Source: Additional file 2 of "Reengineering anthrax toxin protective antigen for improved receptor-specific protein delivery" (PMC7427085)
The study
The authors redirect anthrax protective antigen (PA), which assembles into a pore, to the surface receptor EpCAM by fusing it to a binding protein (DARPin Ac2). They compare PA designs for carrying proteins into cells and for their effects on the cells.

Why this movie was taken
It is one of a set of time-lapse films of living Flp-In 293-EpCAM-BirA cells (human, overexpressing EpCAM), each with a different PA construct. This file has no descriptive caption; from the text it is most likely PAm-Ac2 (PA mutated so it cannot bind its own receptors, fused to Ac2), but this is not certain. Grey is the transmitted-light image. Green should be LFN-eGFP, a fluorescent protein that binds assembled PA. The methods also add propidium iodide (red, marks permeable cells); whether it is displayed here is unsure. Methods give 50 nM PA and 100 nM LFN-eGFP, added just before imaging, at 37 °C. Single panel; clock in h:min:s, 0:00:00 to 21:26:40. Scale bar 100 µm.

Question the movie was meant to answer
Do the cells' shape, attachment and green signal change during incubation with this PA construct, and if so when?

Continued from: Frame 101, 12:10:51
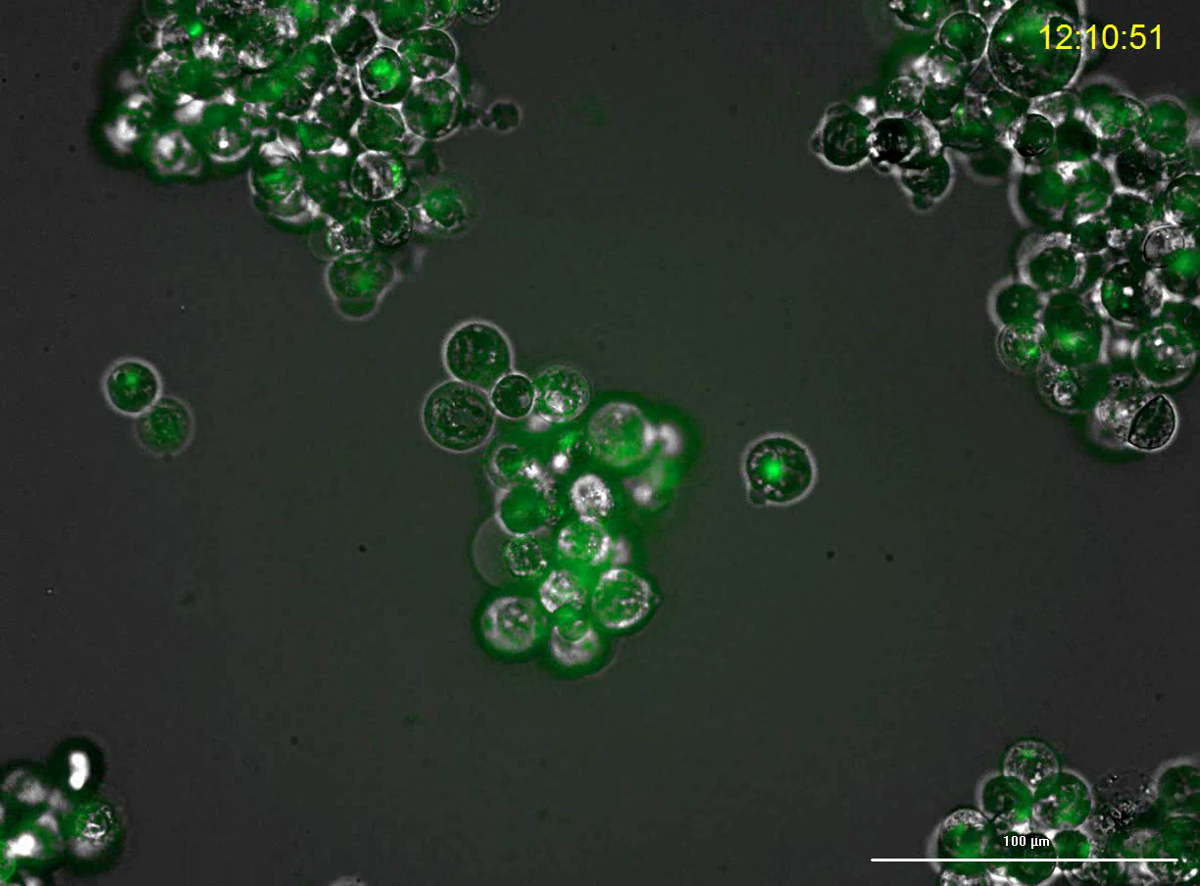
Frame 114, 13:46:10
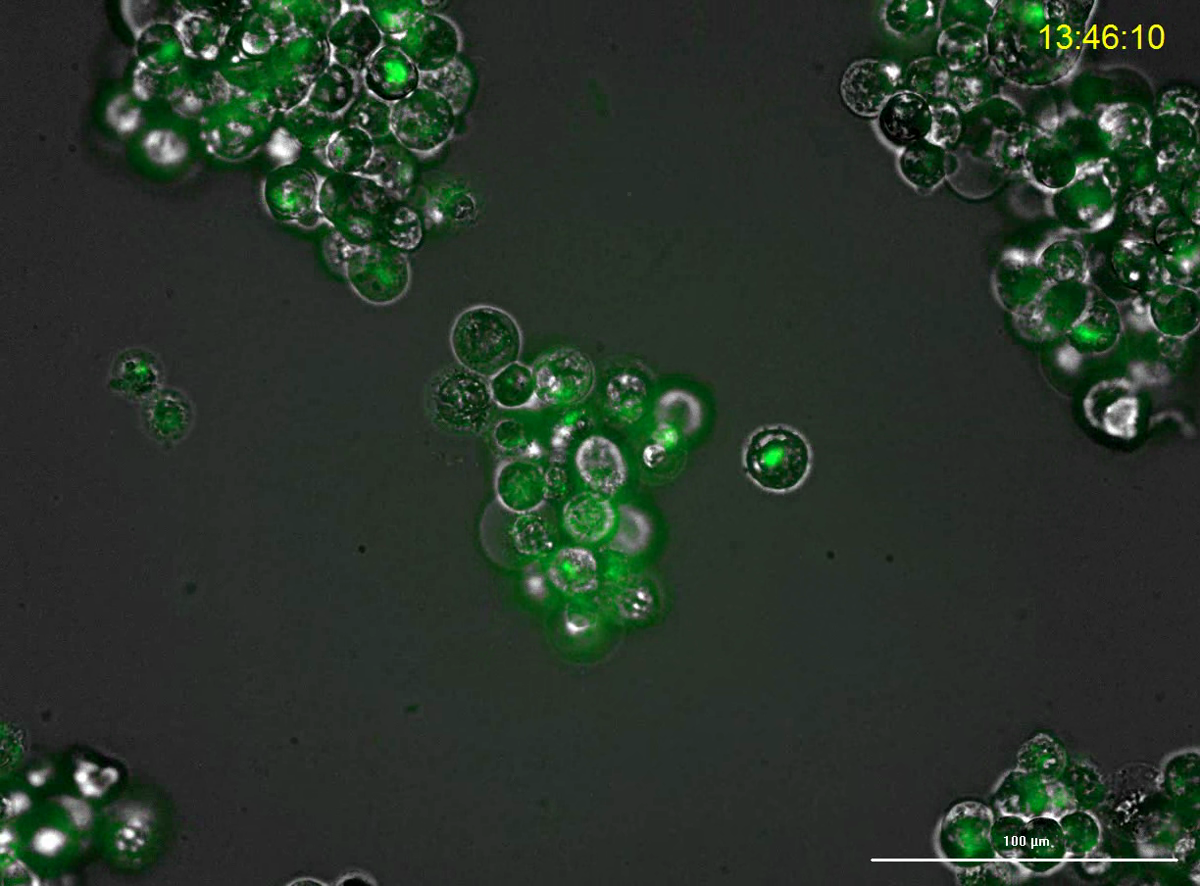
More detached cells now seem to be losing membrane integrity. Between 13:39 and 13:46 the remaining refractile cell of the floating pair abruptly collapses to a granular, fuzzy body like its partner, which failed more than an hour earlier. The lower-left triplet cell changes in the same step, while an adjacent triplet cell stays sharp, so focus alone is an unlikely cause. The two daughters' separate timing suggests that each cell's barrier fails on its own. Lysis fits, with rapid loss of the cytosol's optical density, but dense apoptotic blebbing could look similar.

The isolated cell instead smooths by 12:40 and stays so, probably still intact, with its LFN-eGFP compact.

In the right-hand island's notch, a clear balloon emerges near 12:54 and enlarges, as expected of osmotic swelling. At the foot, the partitioned body becomes a round envelope holding a dense mass, so the flat contact seen there might have been overlap, a cell-in-cell arrangement or one damaged, compartmented cell.

The upper-left cluster's beaded projection swings in and out of view but is still present at 13:24, so it remains tethered. The cell carried below the cluster now sits close against it, so the tented anchor has probably given way.

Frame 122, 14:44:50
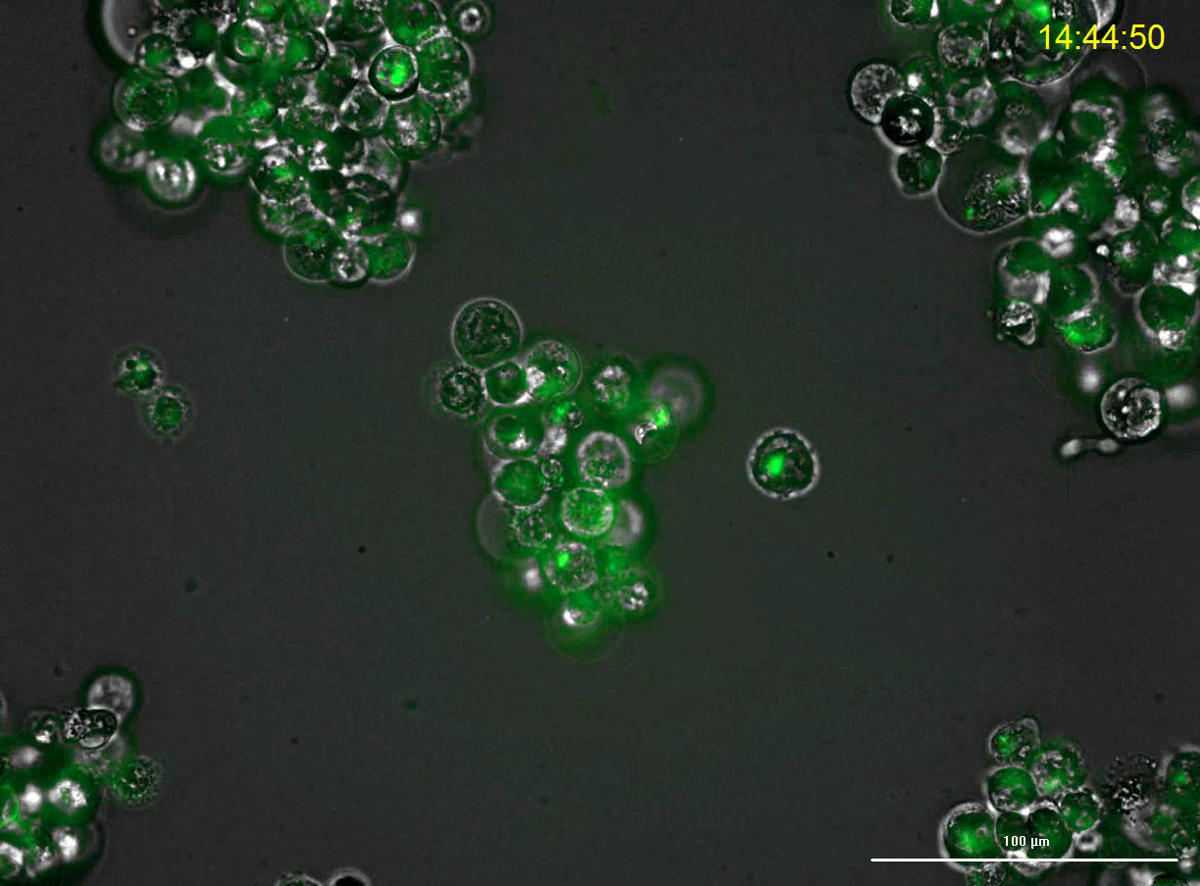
The dying cells are not recovering, which strengthens the case for membrane failure. The floating pair stays granular and rimless across the interval and neither turns nor reblebs as before, and the lower-left triplet cell keeps its fuzzy outline. All three still hold some LFN-eGFP, so any leak has not emptied the trapped cargo.

In the right-hand island's notch, granular contents come to occupy the clear balloon by 14:08 and remain off-centre inside a wide, thin envelope, as expected of osmotic swelling around a failing cell. At the foot, the dense mass loosens into an evenly granular body by 14:37, favouring one damaged cell over my cell-in-cell idea. Its beaded tube swings freely, probably a pearling membrane tether moved by fluid. A cell on the inner edge turns ragged by 14:44, resembling fragmentation.

The isolated cell remains round, with its LFN-eGFP compact again once focus returns. The upper-left cluster keeps compacting, so cell-cell contacts persist.

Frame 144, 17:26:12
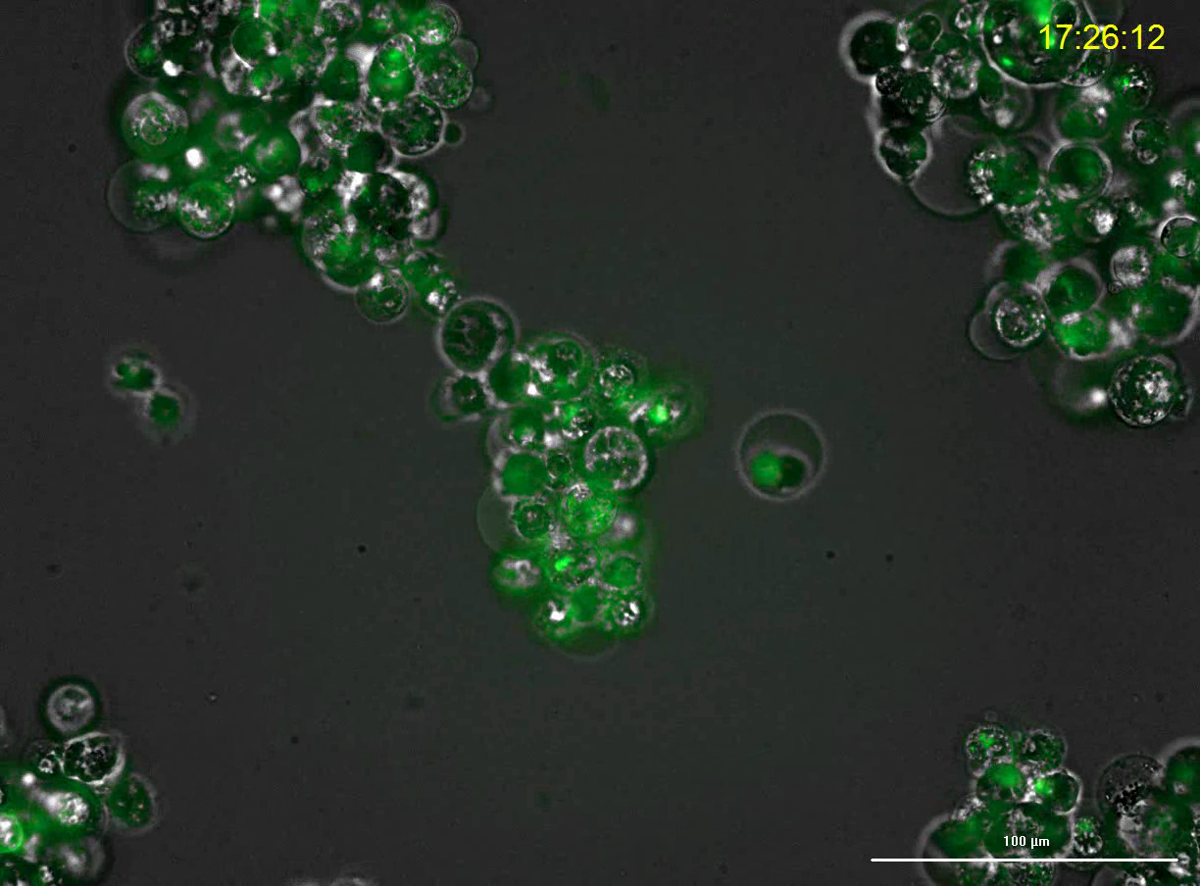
The isolated cell has now gone from reversible blebbing to sustained ballooning, probably because its cortex and ion balance are both failing. It is still round at 15:14; a clear balloon appears by 15:36 and enlarges for nearly two hours without retracting. By 17:26 a wide, thin envelope surrounds a compact, off-centre remnant in two adjoining parts, one rich in LFN-eGFP and one dark, already distinct at 16:56. This fits osmotic swelling as membrane separates from cortex, and the still-smooth envelope suggests it has not burst. LFN-eGFP stays with the remnant and leaves the balloon nearly as dark as the medium, so little of it is freely diffusible, supporting trapped or bound cargo over extensive cytosolic release.

In the right-hand island, the notch balloon persists while its granular contents shift to one side. The foot's tube drops from view by 15:14, but short projections reappear there at 16:20 and 17:11, so it may have been hidden or reformed. Another enveloped cell shows on the inner edge by 17:26.

The upper-left cluster's tail approaches the lower clump and meets or overlaps it by 17:26; drift or settling could explain this, and new adhesion is unproven. The floating pair shows no recovery.

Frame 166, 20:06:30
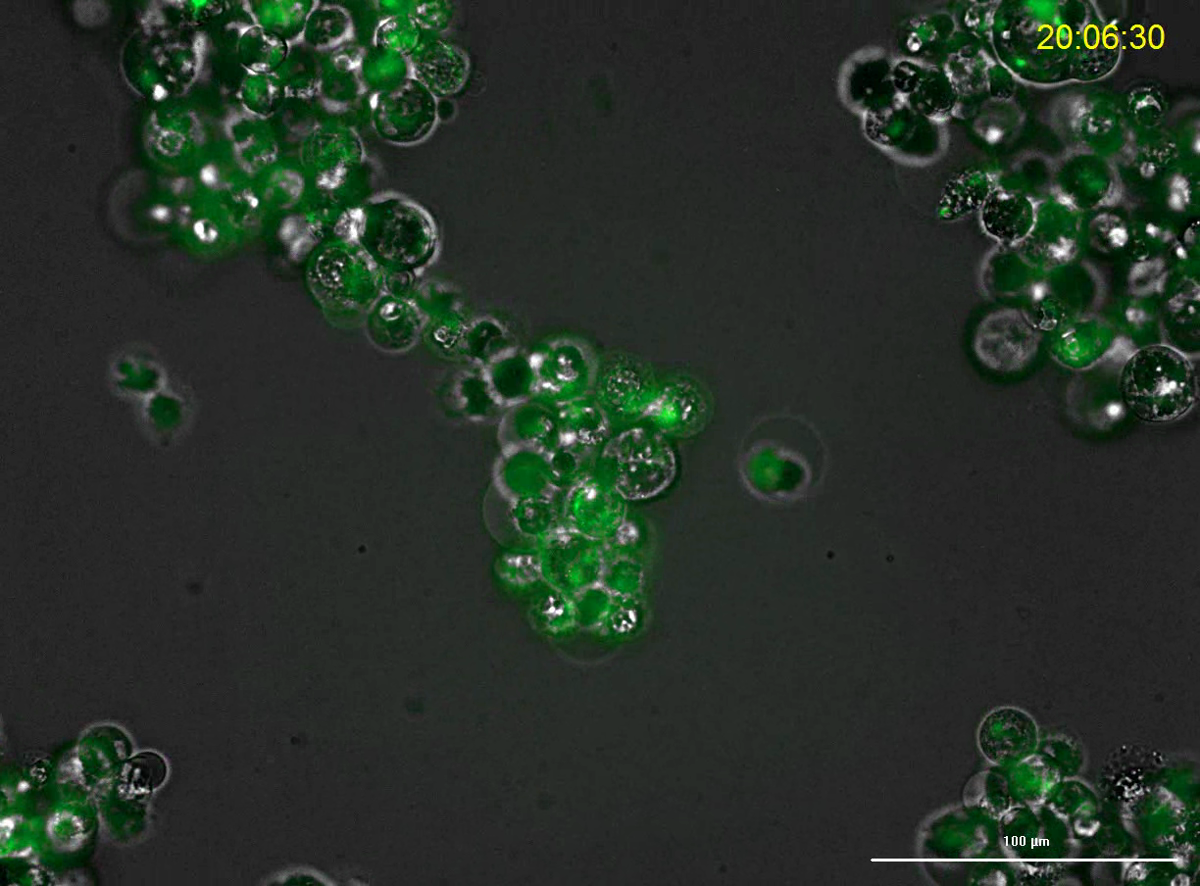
The cells are moving from swelling to probable membrane failure. The isolated cell's balloon stops growing, and its envelope loses contrast from about 17:48 and fades to a faint outline while keeping its width. This suggests that the membrane has become leaky and its fluid now matches the medium optically. The two-part remnant keeps its LFN-eGFP in one part only, so the cargo stays trapped or bound. The right-hand island's notch balloon fades similarly, leaving a ragged, granular remnant by 20:06.

The upper triplet cell, still intact where the upper-left tail meets the lower clump, fails abruptly: its smooth outline is present at 18:17 and gone by 18:24, leaving a smaller granular remnant, so its membrane probably burst or became leaky. On the island's inner edge above the foot, granules spread through a formerly one-sided envelope by 18:24, suggesting internal barriers broke down. New swelling continues: in the tail, a granular cell raises a lobe at about 19:59 that carries LFN-eGFP from the outset.

A chain of cells still spans the two clusters, favouring real contact over my earlier overlap, although passive stickiness could suffice. The floating pair is unchanged.

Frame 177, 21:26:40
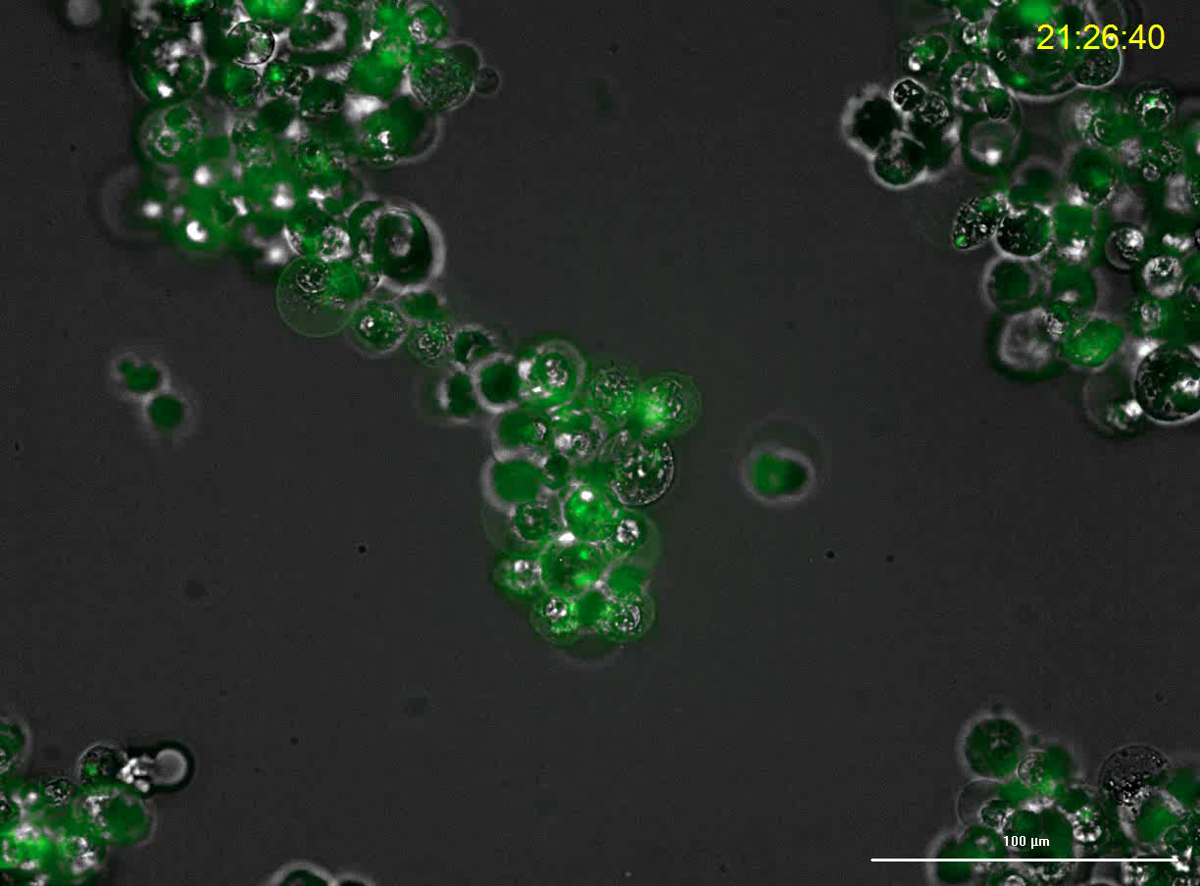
The cells are still swelling at the end, and one carries LFN-eGFP into its balloon. In the chain between the upper-left cluster and the lower clump, a granular cell's labelled lobe widens into a thin envelope by 20:35 and persists to 21:26, with LFN-eGFP inside and along its rim. The interior signal does not thin out steadily as the lobe widens, so membrane-bound cargo or a continuing supply fits better than simple dilution of a fixed pool. The isolated cell's balloon stayed nearly dark, so cargo distribution differs between cells. The rim suggests PA-bound cargo on the membrane, while the interior haze could be freed cargo or out-of-focus membrane signal, so cytosolic delivery remains unproven. In the neighbouring balloon, granules gather into a ring-shaped mass, fitting collapsed contents inside a swollen membrane.

The isolated cell keeps its faint envelope and LFN-eGFP-rich remnant, and the floating pair shows no recovery. The chain still holds. Overall, retraction that was under way by 1:56 was followed by lasting injury, with no visible return to spreading; several cells lost their refractile outlines, though no permeability dye is displayed to confirm lysis.

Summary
The PA construct, probably PAm-Ac2, should dock on EpCAM through its DARPin, be clipped, assemble, bind LFN-eGFP, and after uptake form pores in acidified endosomes; none of these steps is resolved here. The 293 cells began flat and anchored (0:00). Weak LFN-eGFP signal gathered on them from about 1:15. The area they covered fell from about 70% of the field at 1:13 to 57% at 1:56, 40% at 2:25 and 29% at 3:24, and it did not recover; by about 4:30 most had rounded into clumps still joined to one another. Until at least 12:10, many cells blebbed reversibly, most clearly the isolated cell, which suggests that they still had ATP and a working actomyosin cortex. Other cells ballooned, probably through osmotic swelling. Cells then lost their refractile outlines one by one: one of the floating pair by 12:10, its partner at 13:46, the upper triplet cell at 18:24. The isolated cell's balloon grew from about 15:36 and faded from about 17:48, suggesting a leaky membrane. Leakage through PA pores, at the surface or after uptake, is my best guess at the cause, but the movie does not show pores.

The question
Yes for shape and attachment, which the movie answers clearly: cells were spread at 0:00, were retracting by 1:56 and had mostly pulled in by 3:24, with swelling and granular remnants by 21:26. For LFN-eGFP the answer is partial. Signal rose until about 13:40, was patchy by 3:24 and showed compact bodies by 8:16, and it persisted at 21:26, but surface, endosomal and cytosolic cargo cannot be separated, and dying-cell autofluorescence may contribute. The companion film of PAm-sANTXR-Ac2, with nearly the same timing and scale, is a useful comparison: its cells gathered similar LFN-eGFP signal by 3:24 yet still covered about 53% of the field at 7:03, and rounded mainly between 9 and 18 h. So the early collapse is not simply due to imaging or to cargo binding, and the added receptor domain delays it rather than abolishing it. This fits reports that such a domain was added to stabilise the prepore and prevent lysis (PMC10192448). It is one film per construct without an untreated control, and this construct's identity is inferred. Propidium iodide is not displayed here, so death is unconfirmed in this film; in a separate, lower-magnification film captioned PAm-Ac2, dye-positive area rose about 15-fold over 18 h, against less than twofold with PAwt-sANTXR-Ac2.

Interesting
1. Cells released the dish hours before they released each other (from about 1:56; the clumps still held at 21:26). Substrate adhesions may be selectively disabled, or EpCAM-bound PA may help hold neighbours together. I am confident of the order, not the cause. Test: image paxillin and E-cadherin, with pore-dead PA as control.

2. The isolated cell blebbed reversibly for hours (small blebs from 4:22, vigorous from 8:23 to 12:25), then ballooned without retracting. Membrane repair and ion pumping may have kept pace with damage until energy ran out. The two daughters of the floating pair failed over an hour and a half apart, so each cell seems to reach its limit alone. I am moderately sure. Test: ATP and calcium sensors, blebbistatin, and osmotic protection with dextran.

3. LFN-eGFP stayed in the isolated cell's remnant and largely out of its balloon (17:26), yet a chain cell's lobe carried signal from its appearance (19:59) to the end. Cargo may be trapped in endosomes in one cell and membrane-bound or freed in the other. I am fairly sure of the contrast, but not of its meaning. Test: confocal imaging with endosome and membrane markers, split-GFP for cytosolic entry, and bafilomycin.

